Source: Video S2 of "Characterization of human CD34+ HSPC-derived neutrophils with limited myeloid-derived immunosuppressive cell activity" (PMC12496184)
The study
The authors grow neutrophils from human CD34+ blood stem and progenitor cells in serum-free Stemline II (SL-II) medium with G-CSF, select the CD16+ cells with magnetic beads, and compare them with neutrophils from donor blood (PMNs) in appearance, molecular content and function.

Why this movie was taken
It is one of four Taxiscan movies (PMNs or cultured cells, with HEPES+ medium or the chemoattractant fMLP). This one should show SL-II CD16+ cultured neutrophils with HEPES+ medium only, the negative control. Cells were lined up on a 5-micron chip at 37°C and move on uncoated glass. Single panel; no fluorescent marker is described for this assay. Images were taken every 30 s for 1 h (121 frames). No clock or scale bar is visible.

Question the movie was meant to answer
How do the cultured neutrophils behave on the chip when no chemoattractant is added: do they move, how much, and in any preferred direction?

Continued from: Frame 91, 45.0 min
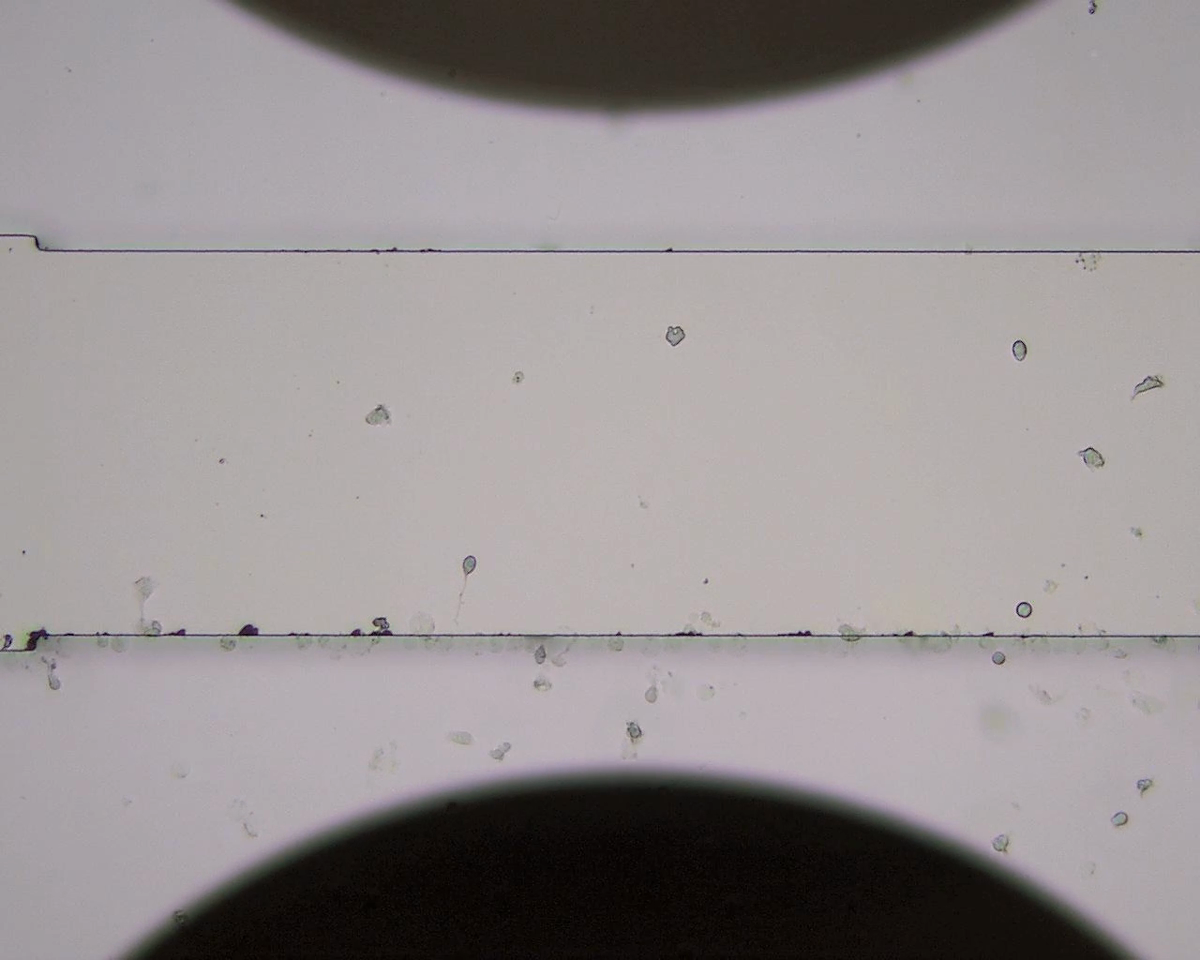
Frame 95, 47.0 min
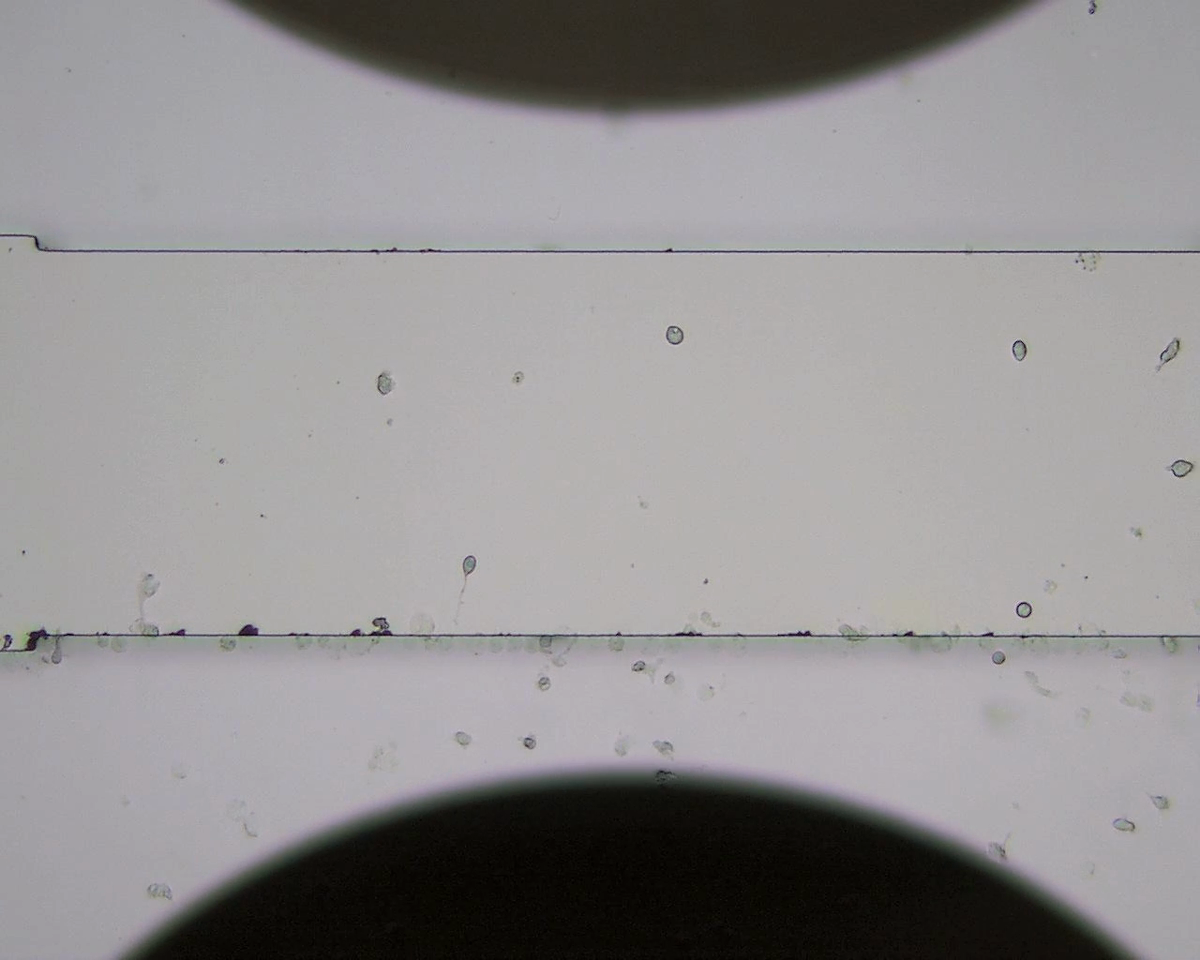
The best crawler re-establishes one stable axis once its split fronts are gone. It covers between five and six cell diameters parallel to the loading edge in 2 min, at a nearly even pace, behind a ruffled front. A necked knob trails it and keeps up with the body until it largely disappears into a compact shape at 47 min. The knob is probably a uropod, the neutrophil's contractile rear, where myosin II would keep pulling the rear along behind the Rac-actin front.

The former contact partner instead turns its axis by 45.5 min and advances about two diameters toward the far compartment. The third terrace cell gains slightly less in that direction and leaves a small particle behind, so the earlier covering of the particle was probably not engulfment.

The farthest crawler withdraws its last lobes and is smoothly round by 46.5 min, with one bright inclusion. After many minutes of budding without travel, this looks more like loss of the motile state, perhaps from damage, than a pause between runs.

Behind the edge, one pale cell elongates with little travel, while another moves away from the terrace. Directions remain mixed, leaving at most a weak bias.

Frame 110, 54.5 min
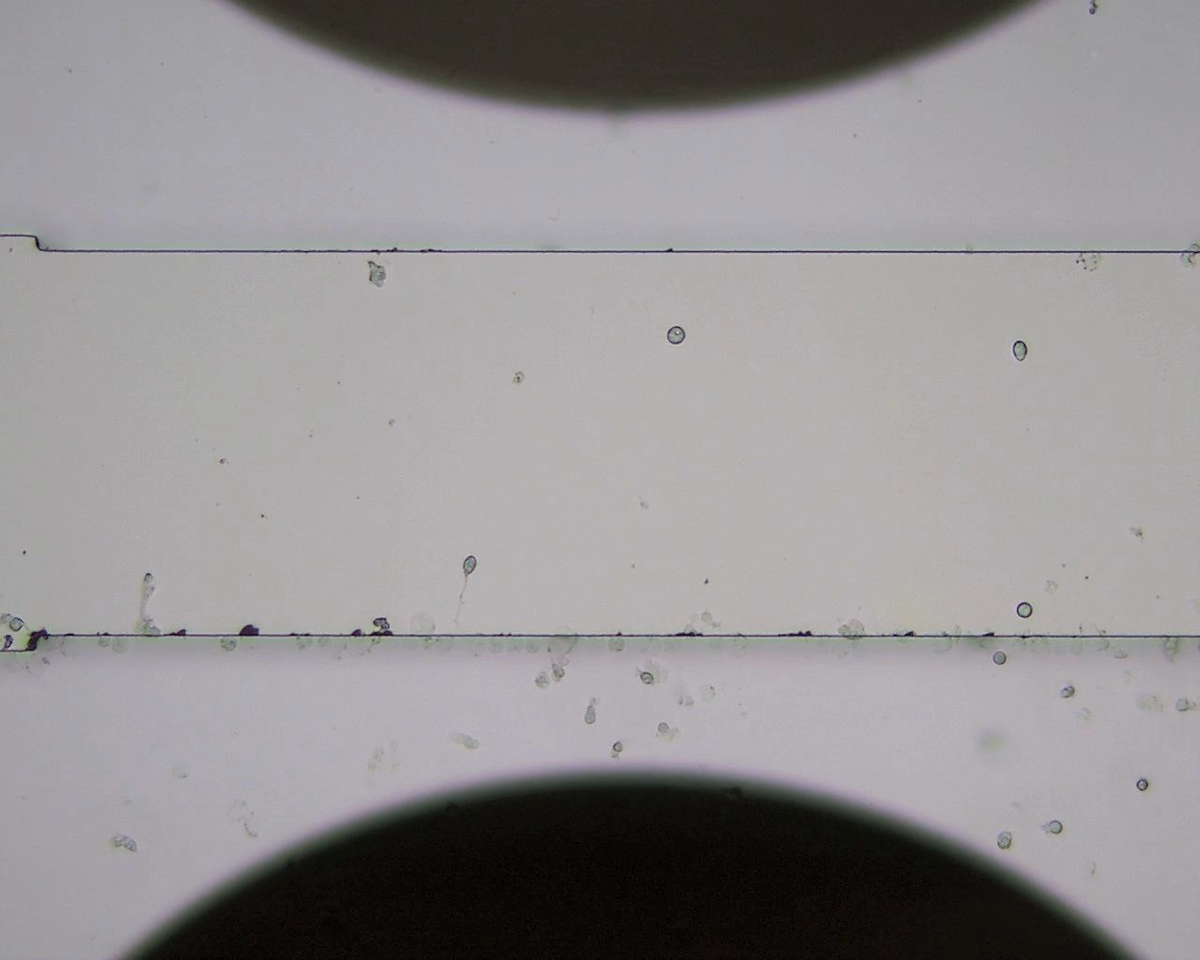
The third terrace cell now sustains a long forward run, so reaching the far edge does not appear to require added chemoattractant. It covers between six and seven diameters at a fairly even pace and ends just short of the far compartment. It alternates between compact and lobed shapes on the way without stalling, so lobes need not stop a cell. Probably the competing fronts stay on its forward side while myosin II keeps drawing in the rear.

The former contact partner also moves toward the far compartment until about 49.5 min, then turns along the terrace and slips out at the side of the field by 52 min. A cell appears beyond the far edge there at 53 min and straddles the edge by 54.5 min; it could be the same cell, returned. The best crawler leaves the field by 48 min. One edge cell newly squeezes onto the terrace at its corner by 53.5 min. These forward runs strengthen a possible weak bias, but they come from very few cells, and most edge cells still have not entered.

Behind the edge, several cells gather by 53 min and scatter by 54.5 min, more like chance crowding than sustained swarming. The tailed teardrop cell stays put.

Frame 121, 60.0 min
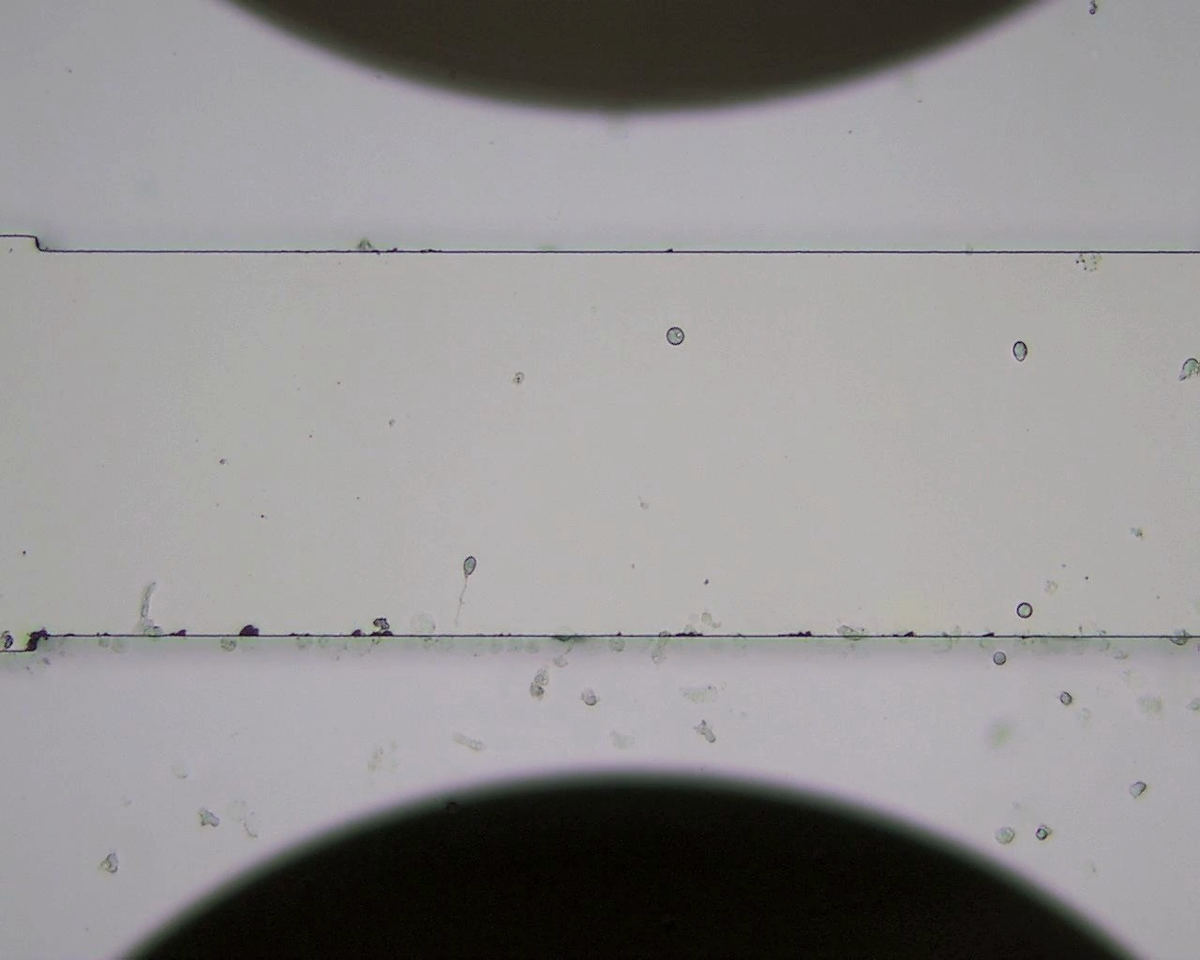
By the end of the hour, the cells still move without a sustained forward bias. The third terrace cell reaches the far edge by 56 min, draws its body across by 57.5 min and then sits against the step in the far compartment, reshaping with little further travel. The cell straddling the far edge near the side of the field, possibly the former contact partner, does the opposite: it comes onto the terrace and heads toward the loading edge. It covers about six diameters by 60 min with some sideways wandering. One crossing against one entry from the far side weakens the forward bias suggested last time.

Behind the edge, cells approach the pillar by 56.5 min and some move back afterwards. Another emerges beside the pillar by 58 min and heads toward the terrace. By 60 min one cell pushes a narrow process across the edge, but most edge cells never enter. Movement both ways across the terrace argues against flow.

If this is the HEPES+ control, these cells probably already have working Rac-actin fronts and myosin II rears, able to polarise and crawl spontaneously. Whether fMLP would align those fronts needs the stimulated movie.

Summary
Neutrophils crawl by assembling actin at a front, through Rac, and retracting a RhoA- and myosin II-driven rear (PMC9630475); fMLP would orient this machinery. Here, probably without it, a minority of cells polarise spontaneously. By 7.5 min one advances into the terrace, then runs parallel to the edge and leaves the field at about 24 min. Another crosses the edge at about 11 min, runs about nine cell diameters forward by 19.5 min, turns, and stalls by 29 min. One cell pivots around a held tail until about 30 min, runs once the tail is drawn in, and briefly touches a neighbour. Another turns back and re-enters the loading compartment by 34.5 min. The best crawler, which entered at 21 min, runs sideways, splits its front near 41 min, backs toward the edge, then forms and resolves a Y by 45 min. A third cell, on the terrace near the edge from the first minutes, clears the far edge by 57.5 min, while another enters from the far compartment. Most edge cells never enter. Competing fronts probably explain many turns, and held rears some stalls, although molecular activity was not imaged.

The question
The cells move, but unevenly: a few travel several diameters in bouts, while most remain at or behind the edge. They show no sustained shared direction. Runs go forward (13–17.5 min, 47–54.5 min), parallel to the edge (24–28 min, 34–41 min) and backward (42–43.5 min, 55–60 min). Cells behind the edge also move both ways, and opposite moves argue against flow; the fixed round cells do not, since they may be pinned in the shallow gap. The movie answers this partly. Spontaneous motility is clear, but a weak forward bias cannot be excluded because few cells entered, a start at one edge favours forward entry, and some left the field. The condition itself is inferred. In the companion movie that looks most like a stimulated version of these cells, dozens spread through the far half of the terrace within 25 min, against at most about four moving cells at any sampled time here; loading differs, so tracking and normalising both would settle it.

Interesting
1. The farthest crawler stops by 29 min, buds small round lobes all around its outline from about 30 to 43 min, and is smoothly round with one bright inclusion from 46.5 min to the end. Blebbing in a damaged or dying cell fits best, but a reversible loss of polarity is possible. The sequence is clear, its cause uncertain. Annexin V with a viability dye and an actin reporter would distinguish these.

2. One stationary terrace cell is a tailless oval at 0 min. A faint line toward the loading edge appears by about 7.5 min, the body becomes a teardrop by 19.5 min, and by 29.5 min the line extends past a small particle and persists to the end. It could be a membrane tether or an adhesive strand left by slight body movement; extruded DNA is less likely. I am confident it grows more visible, not what it is. Membrane and DNA dyes with an integrin stain would test this.

3. Within one supposedly CD16-selected population, a few cells make long runs while neighbours stay still. This could reflect differing maturity, adhesion or loading damage; the cell held by its tail shows that adhesion at the rear can limit travel. The variability is clear, its source unknown. Tracking cells, then staining for CD16, CD11b and viability, would link behaviour to state.

